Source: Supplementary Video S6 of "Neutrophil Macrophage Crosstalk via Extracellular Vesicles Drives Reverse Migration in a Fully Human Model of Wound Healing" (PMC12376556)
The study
The authors build a fully human wound model on a chip. A collagen gel holds a hollow lumen lined with human umbilical vein endothelial cells, with a spheroid of human dermal fibroblasts beside it as the injury site. They use it to test how extracellular vesicles (EVs) from macrophages affect human neutrophils.

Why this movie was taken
It is part of the sterile-injury set, in which the spheroid was serum-starved and heat-killed, with no bacteria. Primary human blood neutrophils, pre-treated with EVs from M1 (pro-inflammatory) macrophages, were loaded into the lumen. Single brightfield panel; neutrophils are unstained and there is no fluorescent marker. The printed clock runs from 00:00 to 08:58 h:min over 270 frames, about 2 min per frame, although the caption says 3 min. Scale bar 50 µm according to the caption. The label matches S6, but the file order does not, and similar sterile-injury movies exist, so the EV treatment is not certain.

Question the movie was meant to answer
How do the neutrophils behave over time in relation to the injury spheroid?

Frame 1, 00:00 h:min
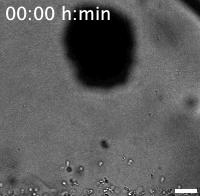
This chip rebuilds the route a neutrophil takes from vessel to wound. An endothelium-lined lumen apparently lies along the lower edge of the field, the opaque mass is the heat-killed fibroblast spheroid, and about 200 µm of collagen separates them. In tissue, dying cells leak damage signals such as ATP, mitochondrial formyl peptides and IL-1α, and activated endothelium adds adhesion molecules and IL-8. Neutrophils then cross the vessel wall, crawl through matrix up the gradient, and can recruit followers with leukotriene B4. With no bacteria present, the experiment asks whether dead tissue alone draws them in, how far and for how long, and, if the label is right, how M1-macrophage EVs alter that. Heat may have destroyed some protein signals, so the spheroid's pull is not a given.

Recruitment looks barely begun. Most small refractile cells, probably neutrophils, crowd at the lumen side, while a handful already sit in the nearby gel, so some had probably crossed before the clock started. They are mostly round, though one still image cannot show whether they are moving. The collagen next to the spheroid holds no clear neutrophils, and its border is smooth. Cells over or inside the spheroid would be hidden, because it blocks the light.

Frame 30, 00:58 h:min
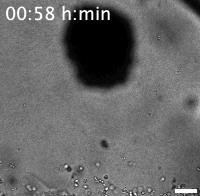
The neutrophils are alive and motile, but over this first hour they search locally near the vessel instead of marching on the dead tissue. Cells at the lumen side change position and neighbours between views, and a few turn briefly elongated, the shape of a polarised crawling cell, before rounding again. One or two newcomers appear in the gel well to the side of the spheroid, which fits sideways wandering better than a directed climb. The foremost cells mostly shift by about a cell width or drift out of focus, still roughly 170 µm short of the spheroid.

Neutrophils in collagen commonly crawl several µm per minute, so a persistent cell could have covered that distance by now. The gradient is probably still weak, or these cells are held by adhesion, local signals or the matrix; the frames cannot separate these. The spheroid keeps its outline, with no sign of attack. The dark clump ahead of the cells never moves, so it is probably debris, not a leading neutrophil.

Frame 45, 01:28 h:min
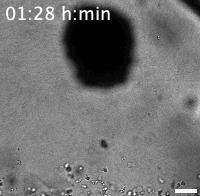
The neutrophils remain active near the vessel, but their crawling still adds up to little net progress toward the dead tissue. In the crowd at the lumen side, cells stretch into short chains and round up again, and one near the vessel elongates, rounds and re-elongates. That repeated cycle suggests their actin machinery polarises and then loses its front. One forward cell drifts several µm ahead and falls back, while another at the far side shifts about 15 µm sideways.

A possible exception is a faint, out-of-focus cell that seems to advance about 30 µm between 01:12 and 01:24, roughly 2.5 µm/min, leaving about 145 µm to the spheroid. That is slow beside the 6–12 µm/min reported for human neutrophils migrating in collagen gel (PMC4320071), so a dense matrix or weak stimulation may hold the cells back. Even so, at this pace a cell that kept its course would cross the gap in under two hours, which makes weak or inconsistent guidance a likely brake too. No followers stream behind it, so there is no sign of swarm-like relay, and no cell is visible at the spheroid's unchanged border.

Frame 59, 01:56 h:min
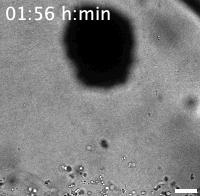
The neutrophils clearly can crawl, but they are not holding a course toward the dead tissue. The faint lead cell near the immobile clump, probably the one that seemed to advance earlier, now wanders: it shifts about 15 µm sideways between 01:42 and 01:46, roughly 4 µm/min, then ends about a cell width from where it was at 01:32, still some 135 µm from the spheroid. Its earlier advance therefore looks more like one leg of a random walk than the start of chemotaxis.

Another cell, if successive sightings on the far flank are one neutrophil, travels about 75 µm sideways and back toward the vessel, near 2.7 µm/min. That strengthens the case that loss of direction limits progress more than inability to crawl, perhaps because spheroid signals are weak or vessel-side cues compete. A dense gel may still slow every cell.

Beside the vessel, a few cells elongate and regroup on the opposite flank, but no stream forms. The spheroid's border is unchanged, with no visible neutrophils.

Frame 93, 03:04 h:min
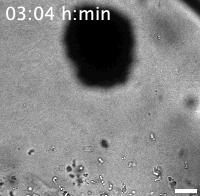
More neutrophils now leave the vessel edge and spread into the collagen, so recruitment is picking up, although guidance toward the dead tissue still looks poor. From 02:30, polarised cells appear in previously empty gel on one flank. On the other, what is probably a single elongated cell advances about 65 µm between 02:42 and 03:04, near 3 µm/min, ending roughly 130 µm from the spheroid.

The lead cell supports the earlier wandering reading. If it is one neutrophil throughout, it surges about 40 µm by 02:08, coming within about 90 µm of the spheroid, then turns sideways and returns almost to its start by 02:52. It evidently builds a working front but does not keep it aimed up a gradient. Another cell stays put from about 02:18 while changing shape, so motility varies between cells.

The wider spread could reflect slowly accumulating injury signals, or simply dispersal after crossing the endothelium. No swarm forms, and no neutrophil is visible at the spheroid's border.

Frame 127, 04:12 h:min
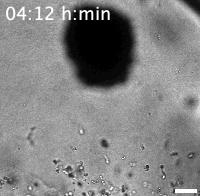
The neutrophils are spreading further into the collagen, but each still makes short runs and then loses direction, so the dead tissue seems to guide them only weakly. The cell that ended about 130 µm from the spheroid dithers until 03:26. It then crawls about 50 µm diagonally inward by 03:50, a little over 2 µm/min, reaching about 85 µm from the border. There it reverses: it thins, slips back by 04:00 and, if the faint sightings are one cell, is about 150 µm out by 04:12. That retreat, at nearly 4 µm/min, is faster than its approach, so getting closer neither held it nor straightened its path. On the opposite flank another cell advances about 45 µm between 03:26 and 03:36, then veers sideways.

Ahead of the vessel-side cluster, a strongly stretched cell appears by 04:00, then shortens with little progress, about 100 µm from the spheroid. A few other cells never move, so some are probably unresponsive or dead.

The cluster stays put and extends sideways by 04:12. Local attraction, perhaps through leukotriene B4, could hold it together, but so could adhesion or trapped debris. The spheroid's visible border remains free of neutrophils.

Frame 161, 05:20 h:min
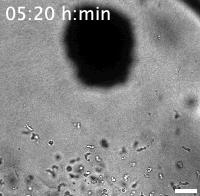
More neutrophils have polarised and spread through the near half of the gel, so recruitment is strengthening, yet the front still stalls well short of the dead tissue. Elongated cells now lie on both flanks and in the middle, where many were round or clumped at 04:12. A faint central cell, if it is one neutrophil, advances about 30 µm by 04:34, to within roughly 75 µm of the spheroid, then slips sideways. A second run brings it to about 65 µm by 05:00, where it sits rounded for some six minutes before falling back about 30 µm by 05:20. It evidently builds a front, loses it and reverses, with nothing nearby that holds it.

The vessel-side cluster is looser than it looked: motile cells rearrange around a round body that stays put, probably debris or an inert cell. On one flank, three or four neutrophils gather about 150 µm from the spheroid. Leukotriene B4 could draw them together, but chance meetings or a shared path through the collagen would look similar, and the group has not grown into a swarm. The spheroid's visible border remains clear, so broader activation is probably outpacing directional guidance.

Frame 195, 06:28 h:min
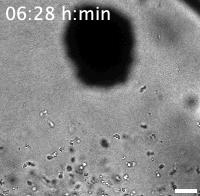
At least one neutrophil now makes a long run toward the dead tissue, the closest approach seen so far. On one flank, a polarised cell idles about 110 µm off the spheroid until about 06:00, then crawls to roughly 40 µm by 06:28. It covers about 70 µm at near 2.5 µm/min, fast at first and slower near the end. What differs from earlier cells is persistence, as expected if a cell nearer the source reads a steeper gradient. One track could still be a lucky leg of a random walk.

On the opposite flank, the small group has loosened, and one probable member has shifted inward to about 110 µm. The earlier central leader seems to fall back about 45 µm toward the vessel by 05:28, then swing sideways across the gel to join it at about 120 µm. Its detour leaves the collagen directly ahead empty and shows how freely these cells change heading. Many cells near the vessel keep rearranging.

No followers trail the lead cell, so swarm-like relay remains unsupported, and no neutrophil visibly touches the spheroid's unchanged border. Guidance now looks patchy rather than absent.

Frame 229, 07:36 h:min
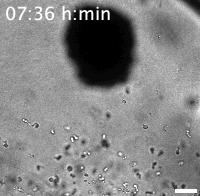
Approach to the dead tissue becomes more concerted here: two neutrophils press toward the same part of it, and one nearly reaches it. Three polarised cells gather about 85–105 µm out by 06:50 and lie in a loose file at 07:02. The likely leader then advances about 50 µm by 07:36, near 1.5 µm/min, ending roughly 20 µm from the spheroid's visible border. A second dashes about 40 µm along much the same path between 07:20 and 07:30, some 4 µm/min, and stops about 20 µm behind, while a third stalls about 60 µm out. Sustained approach by neighbours makes a local attractant or collagen track more plausible. Leukotriene B4 relay is possible, but in zebrafish wounds its synthesis favours clustered cells touching dead tissue (PMC7372224), which these have not reached.

The previous leader turns back. From 06:28 it retreats about 65 µm in 12 minutes, over 5 µm/min, to about 100 µm out, then wanders there. Coming within 40 µm therefore did not hold it, which argues against a steep gradient all around the spheroid.

Guidance remains patchy: the pair on the opposite flank loses ground, and a central cell drops back to the clump. No swarm or clear contact with the spheroid is visible.

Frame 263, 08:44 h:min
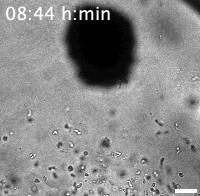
At least two neutrophils now apparently complete the journey and linger at the dead tissue. The earlier leader reaches the spheroid's visible border by 07:48. The second pauses, then covers about 30 µm to join it by 07:58, roughly 3 µm/min. Neutrophil-like shapes keep changing at that spot, stretching outward, rounding and thinning, as if cells were probing the surface or seeking an entry point. They nearly vanish from the edge around 08:42, then one shows again at 08:44, so cells may slip over, under or into the opaque spheroid. Lingering there suggests a local attractant or adhesion to dead cells and matrix, but contact could be overlap at another depth.

Arrival does not trigger a swarm. The third cell remains about 60 µm out and fades from focus, with no followers behind it, so any leukotriene B4 relay looks weak. On the opposite flank, three or four neutrophils bunch about 100 µm out from 08:10, then partly separate by 08:44. Far to the side, a cell that enters level with the spheroid shuttles for more than half an hour about 140 µm away without turning toward it. Late recruitment is therefore real but sparse, while most cells still wander in the near half of the gel.

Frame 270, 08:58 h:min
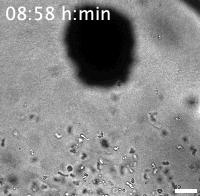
At the end of the movie, arrival at the dead tissue proves reversible. Two neutrophil-like shapes still probe the spheroid's border until about 08:52; then one apparently detaches and backs off about 25 µm in 6 minutes, near 4 µm/min, ending blurred roughly 25 µm out. Only one remains visible at the border. The departing cell might be reverse-migrating, as neutrophils do in zebrafish wounds, where the outward spread fits undirected wandering better than active repulsion (PMC3413999). A single short track cannot say which applies here.

Elsewhere the cells remain vigorous but poorly aimed. One neutrophil leaves the immobile clump, loops about 20 µm toward the spheroid and falls back by 08:58, while neighbours stretch and regroup without net advance. The third former leader has crept in only slightly, to about 50 µm.

Over nine hours, this sterile injury evokes broad motility and late, sparse, partly reversible recruitment, with no swarm visible. Without a control, the EVs' contribution cannot be judged.

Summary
The chip places neutrophils in an endothelium-lined lumen, with collagen between them and heat-killed fibroblasts. Damage signals, adhesion and possible neutrophil relay could guide them across. At 00:00 most cells crowd at the apparent lumen edge, with a few already in the nearby gel. Until about 02:00 they polarise, round up and wander near the vessel. From 02:30 more enter the collagen, and by 05:20 they occupy its near half. Probable single-cell tracks run at about 1–6 µm/min, mostly below the 6–12 µm/min reported for human neutrophils in collagen gel (PMC4320071). Even 2 µm/min would cross the gap in two hours, so turning back limits progress most, though the gel or weak stimulation may slow the cells. Leading cells reverse at about 95, 85 and 65 µm from the spheroid (02:08, 03:50, 05:06), and another comes within about 40 µm at 06:28 but retreats to 100 µm by 06:40. Three then gather in a loose file, and two reach the spheroid's visible border between 07:48 and 07:58. One apparently backs off by 08:58. The spheroid's outline barely changes and no swarm forms, though its opacity could hide entry. Continuing shape change and crawling show that many neutrophils remain active after nine hours.

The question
Partly answered. The neutrophils spread toward the injury: comparing 00:00, 04:12, 07:36 and 08:58 shows progressively more cells farther into the gel. Direct approach is late and sparse, clearest from 07:02 to 07:58, and contact is reversible (08:52–08:58). What drives the spread stays open. Averaged over many short tracks, cells drift toward the spheroid at about 0.2 µm/min, no more than unguided simulated cells starting at the lumen give in the same measurement. Cells crawling at 2 µm/min and turning every 5–10 minutes would also disperse 100–150 µm in nine hours without guidance. The movie therefore shows cells arriving but does not prove chemotaxis. Without untreated cells or a spheroid-free gel, and with the treatment label uncertain, it cannot show an EV effect. The companion movie labelled M2-EV has cells at the dead tissue by about 06:40, earlier than here, but far more cells start out, so it is not a control.

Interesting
1. Three neutrophils gather in a file and two reach one part of the spheroid, the second along much the leader's path (07:02–07:58). They could share a local attractant, leukotriene B4 or a collagen track. That two arrived together is fairly sure; the cause is not. Image the collagen by reflectance, block the leukotriene B4 receptor BLT1, and check whether later cells reuse the path.

2. Proximity and arrival neither trigger a swarm nor reliably hold cells. In zebrafish wounds, leukotriene B4 synthesis favours clustered neutrophils touching dead tissue (PMC7372224), so too few cells may have arrived; heat may also have destroyed starting signals, or EVs may alter retention. The missing visible swarm and the retreats during approach are fairly sure; the retreat after contact rests on one short track. Label nuclei, image in 3D, and compare heat-killed with freeze-killed or laser-wounded spheroids, with and without EVs.

3. Motility differs between cells: many crawl while some rounded bodies never move. This could mean staggered activation, adhesion, or death or debris; confidence is moderate. Add viability and calcium dyes, track each cell, and compare persistence with EV-free neutrophils.

